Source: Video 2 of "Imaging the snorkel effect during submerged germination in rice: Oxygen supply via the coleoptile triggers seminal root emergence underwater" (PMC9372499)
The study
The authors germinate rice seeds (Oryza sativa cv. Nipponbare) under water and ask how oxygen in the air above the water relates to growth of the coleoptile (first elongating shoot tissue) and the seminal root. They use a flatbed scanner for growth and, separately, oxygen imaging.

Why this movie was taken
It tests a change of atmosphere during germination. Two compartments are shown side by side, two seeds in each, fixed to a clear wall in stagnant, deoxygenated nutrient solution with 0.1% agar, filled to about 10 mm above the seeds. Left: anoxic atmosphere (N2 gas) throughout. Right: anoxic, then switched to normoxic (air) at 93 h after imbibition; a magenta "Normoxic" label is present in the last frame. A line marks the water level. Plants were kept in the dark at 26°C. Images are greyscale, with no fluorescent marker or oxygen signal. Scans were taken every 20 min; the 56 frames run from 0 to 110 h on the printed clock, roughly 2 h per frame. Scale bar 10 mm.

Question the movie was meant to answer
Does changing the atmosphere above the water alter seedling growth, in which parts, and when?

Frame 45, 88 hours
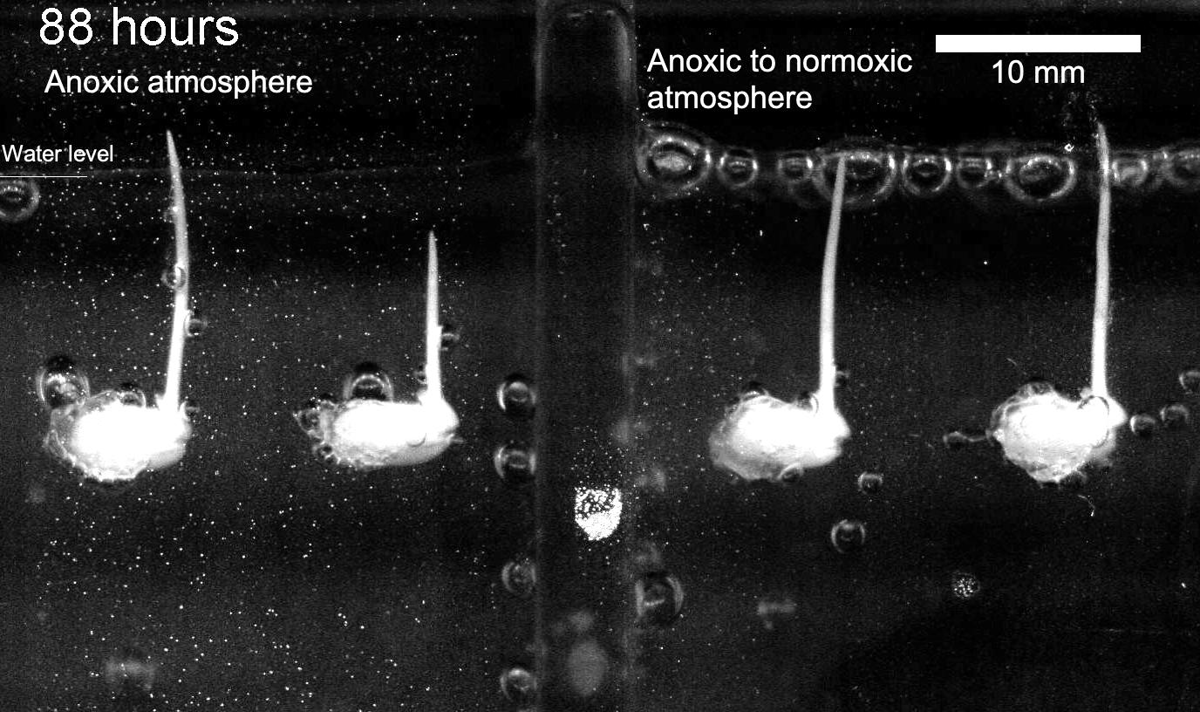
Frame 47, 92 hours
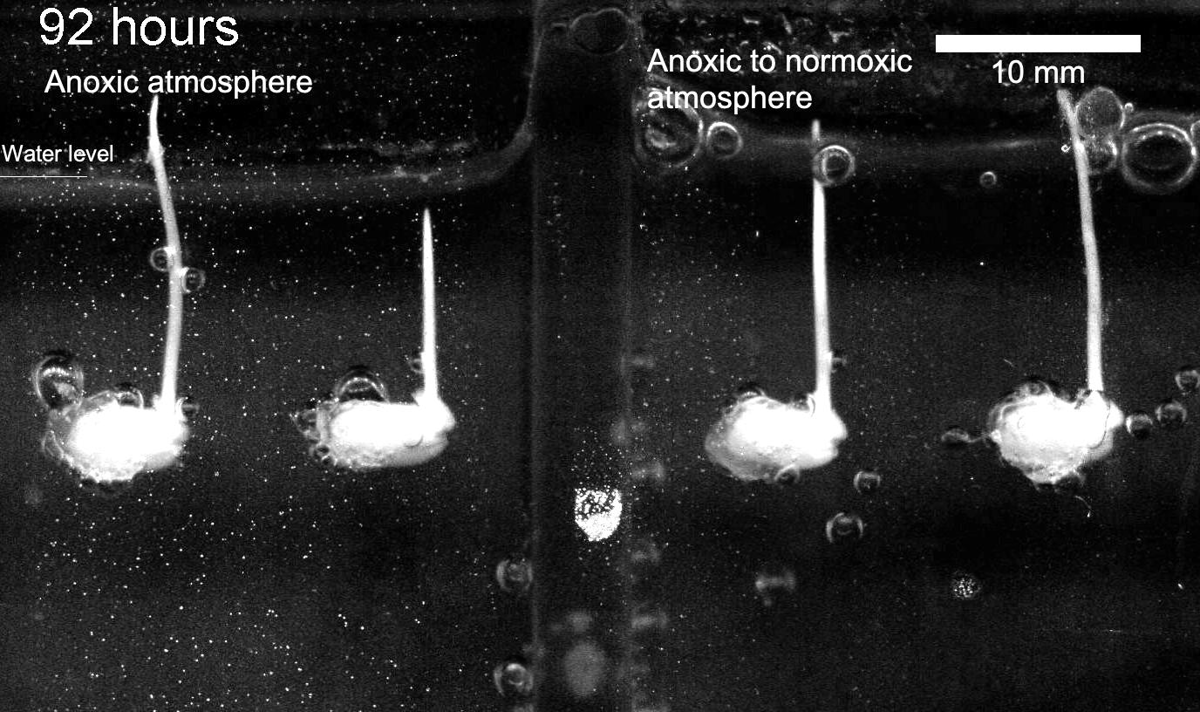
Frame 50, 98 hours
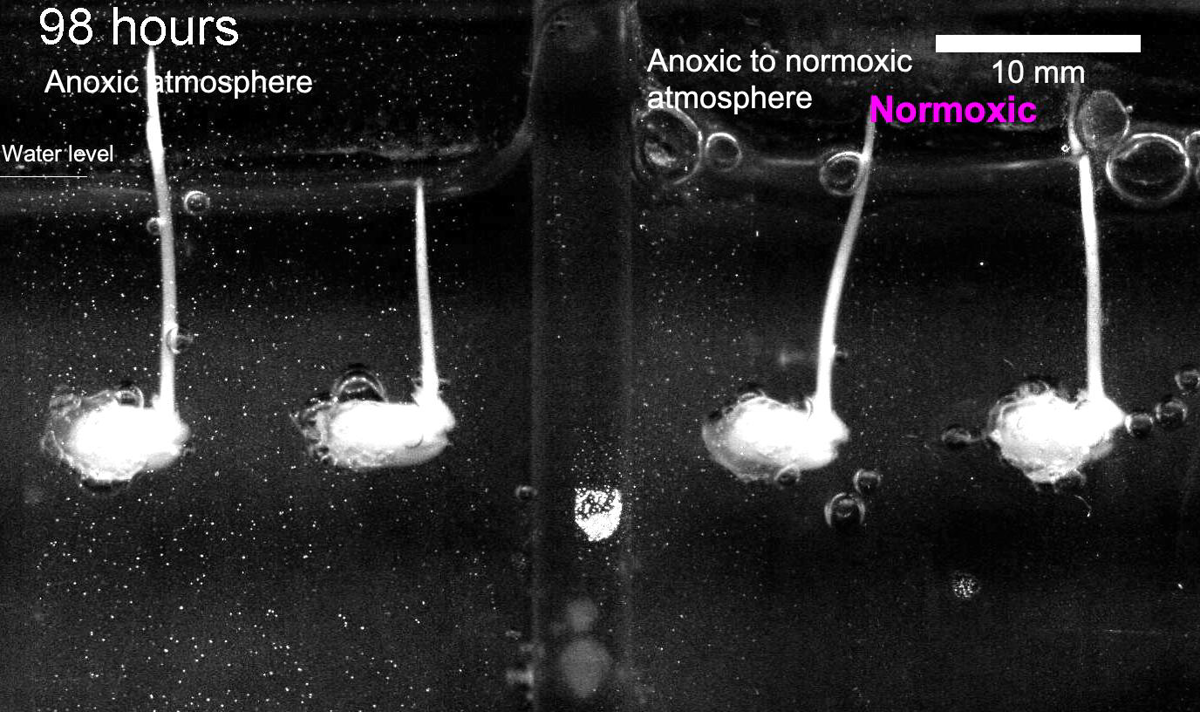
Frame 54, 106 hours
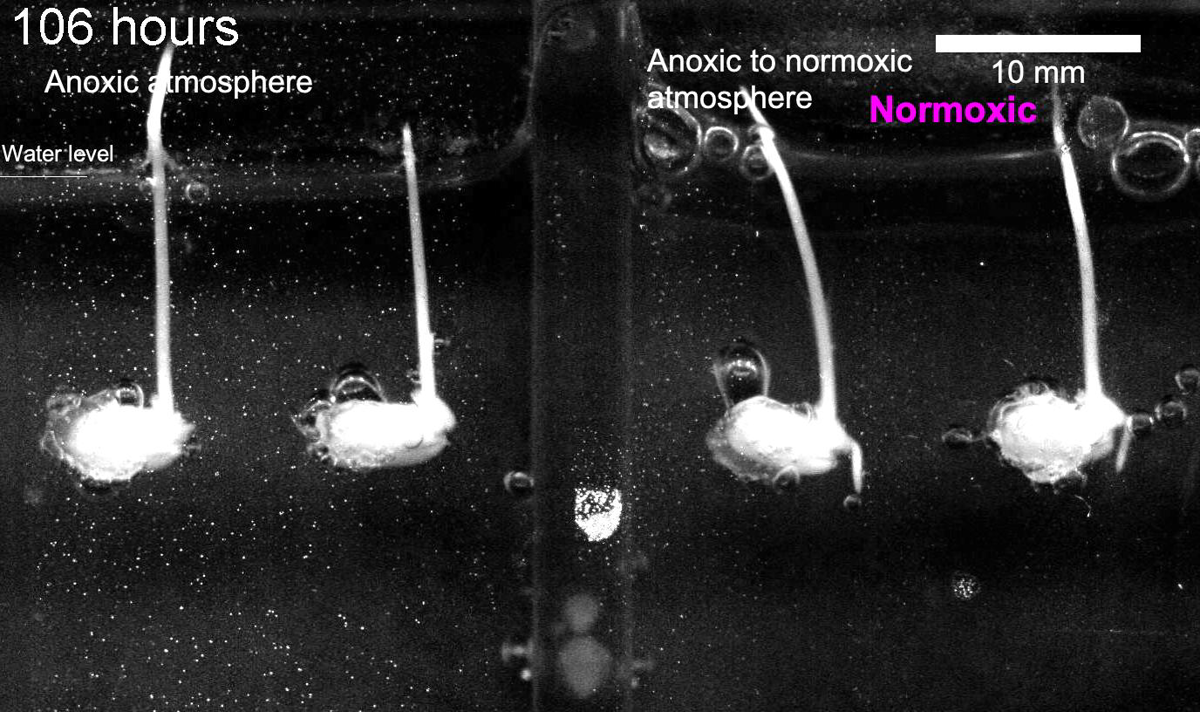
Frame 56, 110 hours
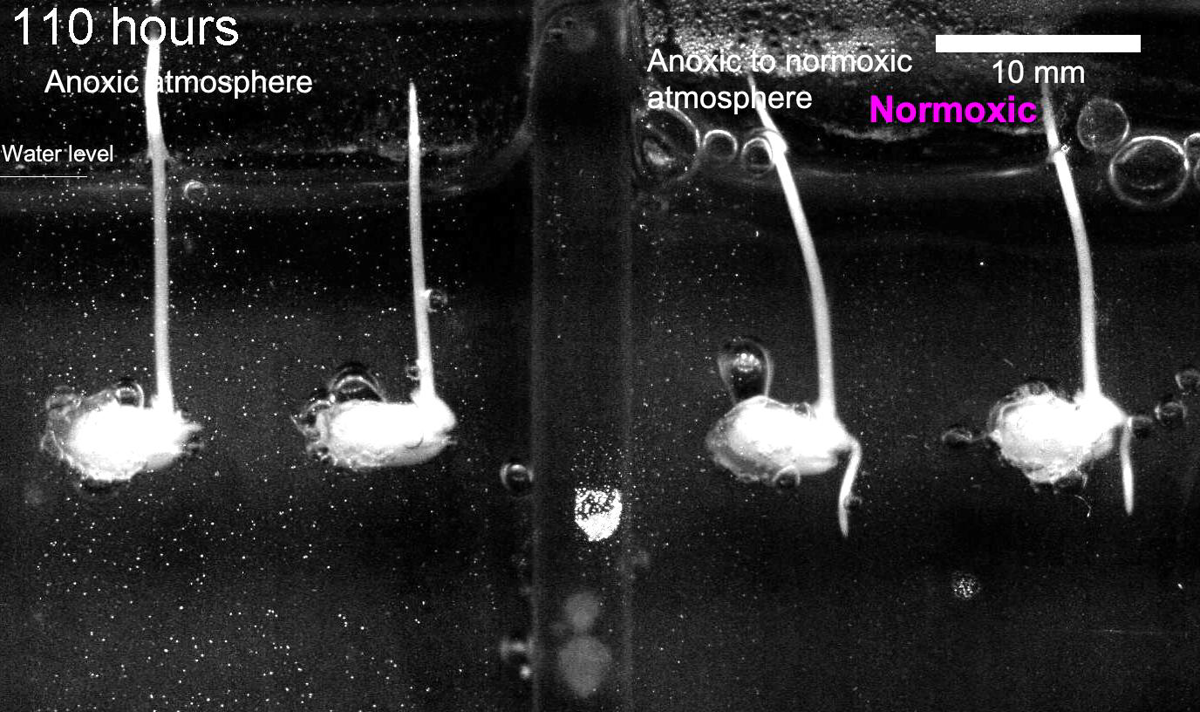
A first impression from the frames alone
Seminal roots start hours after air arrives, while control shoots standing in N2 gas trigger nothing comparable. Seen: all four embryo ends are blunt at 92 h. Roots are visible at about 100 h and by 104 h in the switched pair and reach about 4.5 mm by 110 h. The leading control's shoot has stood in N2 gas since about 82-84 h with no comparable root. Established: oxygen diffuses through gas-filled tissue within minutes, and root growth is usually more oxygen-demanding than rice coleoptile elongation. Inference: a lag of 7 h or more is too long for gas-phase transport along an open shoot, so it probably includes rebuilding respiration, restarting the cell cycle or breaking through the coleorhiza. The lag may hold most of the unknown biology here.

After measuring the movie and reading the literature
Rice roots emerge hours after air returns
When air replaces nitrogen above submerged rice seedlings, both filmed seedlings start a root only about 5 to 11 hours later, as the paper itself reports, while of two seedlings kept in nitrogen one makes only a half-millimetre bump and the other nothing.

A submerged rice seedling sends up a hollow shoot, the coleoptile, before it makes a root. The first reader saw that after air replaced nitrogen above the water, roots took hours to start, and asked whether that wait hides unknown biology.

The wait is real in 2 of 2 switched seedlings. One embryo end is blunt until 98 h and carries a 0.65 mm point at 100 h, reaching about 4.9 mm at 110 h. The other has no measurable root until 104 h and reaches 3.9 mm. From the stated 93 h switch the delays are roughly 5-7 h and 9-11 h. The container was disturbed between 90 and 92 h in both compartments, so time zero is soft by an hour or more.

Neither of 2 nitrogen controls makes a comparable root, but one is not blank: its embryo edge creeps out 0.6 mm by 110 h, while the other does not move. The paper's text says no roots formed in nitrogen, yet its plots dip to about 0.4 and 1 mm. Whether the bump is a root was not seen.

In Video 1, 2 of 2 seedlings under air root about 5-8 h after their tips surface, and 0 of 2 in nitrogen root comparably. In Video 3, oxygen reaches 3 of 3 embryos abruptly, roughly within half an hour once it begins.

The source paper already contains the finding. It states that roots appeared eight hours after the switch and plots it. It goes further than the reader: oxygen appears at the embryo about 3 h after the tip surfaces and roots about 9.6 h after that, in seven air-grown seeds. Sections show the coleorhiza breaking, alcohol dehydrogenase falls modestly, and the model figure draws this order.

So the idea that most of the lag follows oxygen arrival is supported by the authors' data, not by this movie, where oxygen was not measured. Two results cut against it being a fixed interval: one switched seedling and both Video 1 air seedlings rooted faster than the optode averages predict. The claim that transport takes minutes is too strong, because of the delay before oxygen appears. Restarting respiration or the cell cycle is untested.

The coleorhiza is a known barrier in rice, and delayed root recovery after anoxia is discussed elsewhere. What is left is small: a late bump in one nitrogen seedling. Embryo oxygen readings in switched seedlings, alongside the 20 min scans, would settle how the delay divides.

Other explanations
1. Slow oxygen delivery makes up most of the lag (headspace exchange, wet or closed tips, bubbles). For: the authors' mean delay of 3.2 h from contact to halo; Video 3's left tip is at the surface by about 111 h and its halo starts only after 112:15. Against: once started, the rise takes about 30 min, and switched tips already stood in gas. Not tested here because oxygen was not measured. About 20% as the main cause; 1-3 h contribution likely.
2. Developmental age. For: 1 of 2 controls makes a 0.6 mm stub by 110 h, and the paper's N2 means reach about 0.4 mm (Fig 3C) and 1 mm (Fig 2C). Against: switched roots start hours earlier and reach 4-5 mm. Under 5% for the main effect.
3. The 90-92 h handling, not oxygen. Against: both compartments were disturbed, only one rooted (2 of 2 against 0 of 2). Under 5%.
4. Compartment or seed-vigour bias. For: only 2 against 2 seeds here; L2 was late to the surface. Against: L1 was as advanced as the switched seeds; the paper plots n = 3-5. About 5%.

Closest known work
Nearest: PMC9372499 (opened; the source). Same event, same lag (8 h), same control, plus oxygen timing, coleorhiza anatomy and ADH. Left as new: only the reader's untested candidates (respiration, cell cycle) and the small control stub that its plots show but its text denies.
PMC7465159 (opened in passages; review): radicle delayed under low oxygen, primary root and leaf after reoxygenation; no hourly lag in the passages read.
PMC4981591 (opened in passages): coleorhiza is the main physical barrier to radicle protrusion in rice; no anoxia-to-air switch in the passages read.
PMC7072260 (opened in passages): seedlings given 12 h anoxia then air; argues root growth resumes after a repair period linked to auxin; different tissue and stage.
PMC12518287 (abstract only): proteomics of rice anoxia and re-aeration.
Narsai et al. 2017, known only through the source paper: roots within 1 day of aeration.

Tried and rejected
A row trace failed for R1 (curved root) and was replaced by geodesic length. New-pixel counts were dominated by the 90-92 h brightness and position change and by bubbles, so edge position was used for controls. L1's whole-window right edge and Video 1 seed 1's right edge stuck on fixed bright specks; Video 1 was re-measured by geodesic length, which lengthened the air lag from my first estimate of about 6 h to 5-8 h. The stub on the fourth Video 1 seed is confounded by a bubble; the third's edge moves only 904 to 914 px by 110 h. A constant lag, and a clean difference in lag between air and switched seeds, were both tried and not upheld.

